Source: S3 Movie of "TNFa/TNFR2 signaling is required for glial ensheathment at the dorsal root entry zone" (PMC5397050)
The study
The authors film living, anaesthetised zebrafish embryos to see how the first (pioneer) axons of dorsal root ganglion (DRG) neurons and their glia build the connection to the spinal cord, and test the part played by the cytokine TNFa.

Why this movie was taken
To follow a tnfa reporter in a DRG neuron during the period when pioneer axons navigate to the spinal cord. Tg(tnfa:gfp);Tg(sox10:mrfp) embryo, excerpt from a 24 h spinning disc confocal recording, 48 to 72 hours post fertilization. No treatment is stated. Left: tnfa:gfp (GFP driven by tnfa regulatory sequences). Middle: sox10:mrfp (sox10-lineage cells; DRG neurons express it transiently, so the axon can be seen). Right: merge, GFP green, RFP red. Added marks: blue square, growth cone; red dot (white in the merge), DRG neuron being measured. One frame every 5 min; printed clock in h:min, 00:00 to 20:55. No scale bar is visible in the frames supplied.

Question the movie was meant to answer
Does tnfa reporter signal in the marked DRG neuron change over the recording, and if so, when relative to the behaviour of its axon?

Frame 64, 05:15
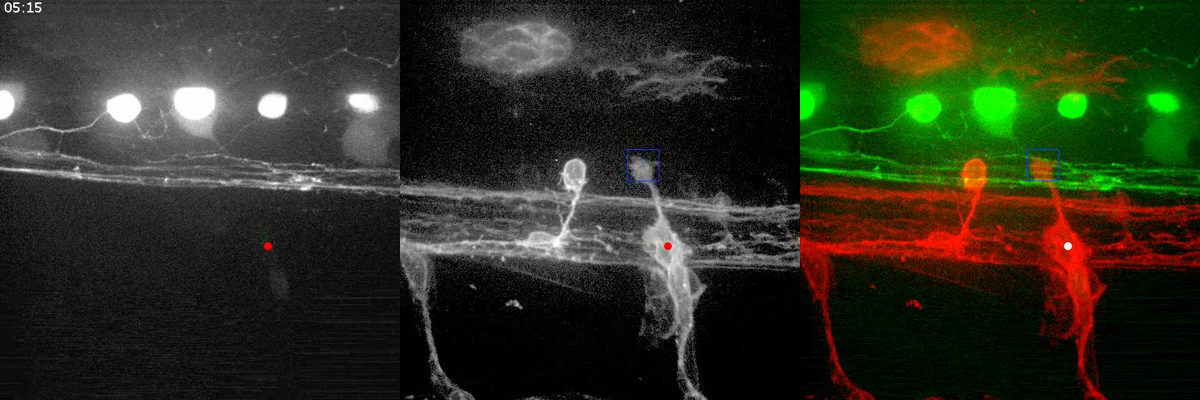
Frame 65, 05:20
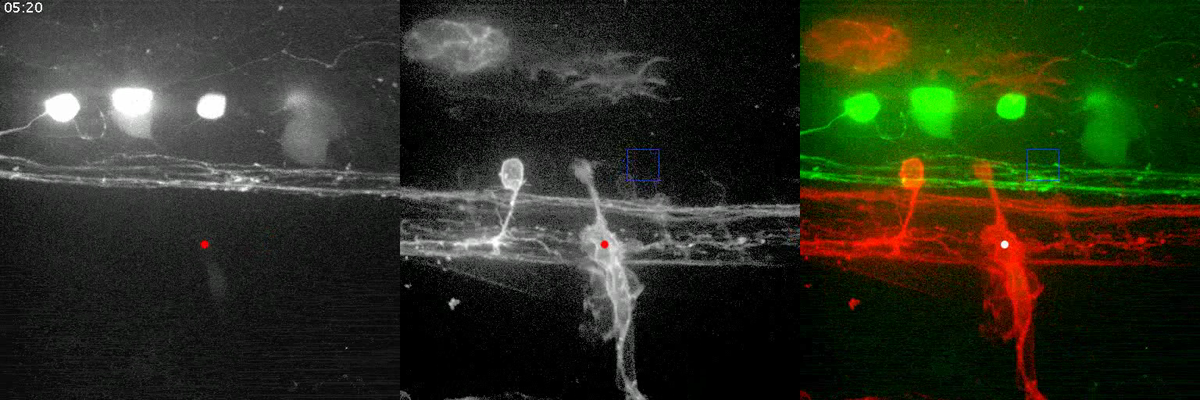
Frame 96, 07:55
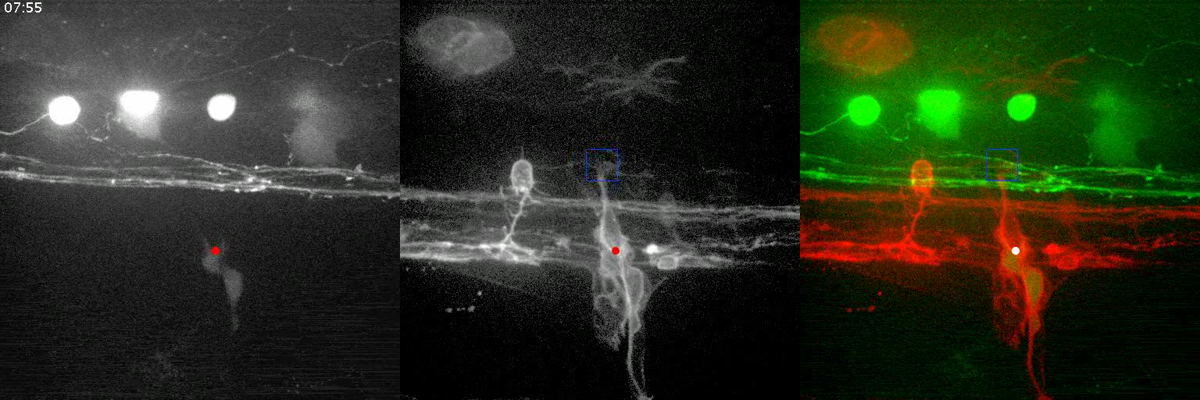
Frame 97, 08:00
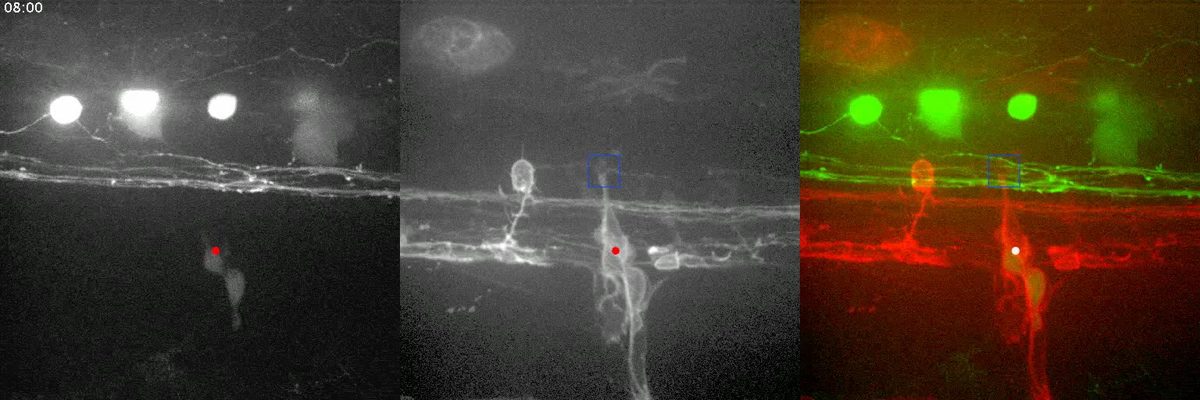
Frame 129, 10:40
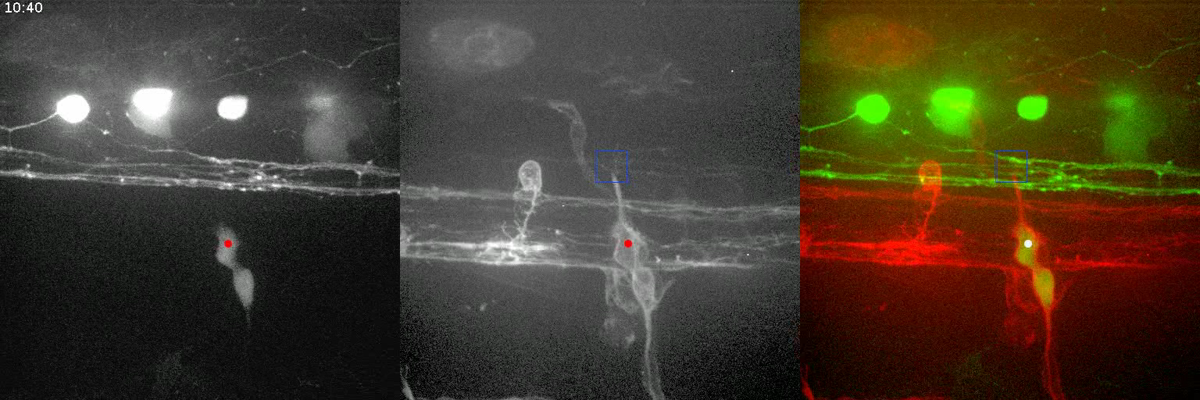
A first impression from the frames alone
The ventral neighbour shows tnfa:gfp about two hours before the pioneer neuron, then the two rise in parallel. Seen: a faint tnfa:gfp outline lies ventral to the mark from about 03:45 and is clear by 05:15, while the marked soma is still at background. The marked soma rises above noise at about 05:45, and both then brighten together to 13:20 while the longitudinal fibres stay level. Inference: if tnfa were switched on by a neuron's own axon entering the cord, the ventral cell should not lead before any visible entry. A maturation timer, a ganglion-wide cue, or a signal passed from the ventral cell to the pioneer would fit the order better.

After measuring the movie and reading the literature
One ganglion neuron lights up before its neighbour
In the one zebrafish sensory ganglion filmed, the lower of two nerve cells began to glow with a TNFa reporter about two hours before the marked upper one, and before the sensory axon visibly branched along the spinal cord.

What could not be tested comes first: this is one ganglion in one fish, no other movie supplied carries the reporter, and nothing here tests a cause.

Two neurons of that ganglion switch on a tnfa reporter, and they do not do so together. After registration and background subtraction the ventral cell rises above baseline at 02:45 to 03:10 and the marked dorsal cell at 05:05 to 05:35. The lag is near two hours at low signal (60 to 125 min at level 8 over ten region settings) and vanishes by about level 60, where some settings reverse it. The dorsal cell climbs more steeply, so the two are parallel only after about 08:00. The exact ventral onset is soft: a faint signal may be present by 01:35 to 02:20, and fitted onsets range from 0.5 to 2.9 h. Neither trace steps up at the frame 37 or 65 acquisition changes, and red bleed-through is excluded because the reddest part stays dark in green.

The first reader inferred that the ventral cell leads before any visible entry. That is half right. The growth cone lies over the dorsolateral fibres by about 02:00 and is at their dorsal edge by about 03:05, so ventral onset falls around its arrival. Clear branches on both sides come only at 05:45 to 06:25, with a slight earlier spread on the left. The 2019 study (PMC6362287) takes bifurcation as entry; by that rule the ventral signal is 2.5 to 3 h early and the marked cell about on time. A projection cannot show when the axon crosses the cord surface.

Whose axon it is remains open. Between 04:20 and 05:35 a faint green strand runs from the ventral cell across the marked site towards the axon base, but late frames make the axon look continuous with the dorsal soma. I favour a plain reading: the ventral neuron is older or further along, perhaps owner or co-owner of the pioneer axon (about 45%). A maturation timer is next; pre-entry axotomy (Fig 3G, n = 5) weighs against a pure one.

The paper describes one neuron and states that GFP follows entry. Its Fig 3C, from this movie, puts the 300 min arrowhead on the ventral cell and later ones on the dorsal cell: drawn, but the order not mentioned. What is left as new is that order in one ganglion. The raw stacks behind Fig 3D, scored cell by cell, would show whether it is general.

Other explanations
(1) Maturation timer, independent of either cell's axon entry: about 28%. For: ventral GFP precedes visible bifurcation by 2.5-3 h and may start earlier still; a smooth logistic fits better than a two-slope hinge. Against: pre-entry axotomy left 20% GFP+ (Fig 3G, n = 5), and blocking invasion with SU6656 cut GFP+ ganglia (1.35 against 9.83 per animal, PMC6362287). (2) Ganglion-wide cue with different delays, or a signal from ventral to dorsal cell: about 15%. For: converging traces. Against: the two-hour lag; one ganglion without perturbation cannot show signalling. (3) Optical or measurement effect (depth, z-range shift at frame 65, red dot hiding part of the marked site): about 10%. For: a blurred cell and a bright cap vanish after frame 65 (supplied frames). Against: small steps at frame 65, and the dorsal red outline is visible throughout. (4) Ventral cell not a neuron: about 2%; it becomes a smooth bright bipolar soma with a long thin peripheral process.

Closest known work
Nearest: PMC5397050 (source; opened), same movie and reporter, onset tied to pioneer entry; it treats one neuron and does not describe an order. PMC6362287 (opened, passages): uses Tg(tnfa:gfp)+ ganglia to validate axon entry and defines entry as bifurcation after approach; scored per ganglion. PMC3438120 (opened, one passage): neurons are added to zebrafish DRG through larval life, so unequal ages are expected; no tnfa in what was read. PMC6996490 and PMC9207214 (opened, word search): no per-neuron tnfa timing found. Left as new: in 1 of 1 ganglion, the order of the two neurons and a first GFP signal before visible bifurcation.

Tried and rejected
A shared acceleration of both cells at about 06:16 and 06:28 (two-hinge fit): a logistic fits better by BIC (83 against 104; 126 against 164), so not claimed. Acquisition changes at frames 37, 65 and 97 as the source of the order: rejected by step tests. Bleed-through and saturation: rejected. The two-pronged dorsal end of the marked soma at frames 94-112 sits at the overlaid dot and was not interpreted. Assigning the axon to one soma from late GFP: not possible.

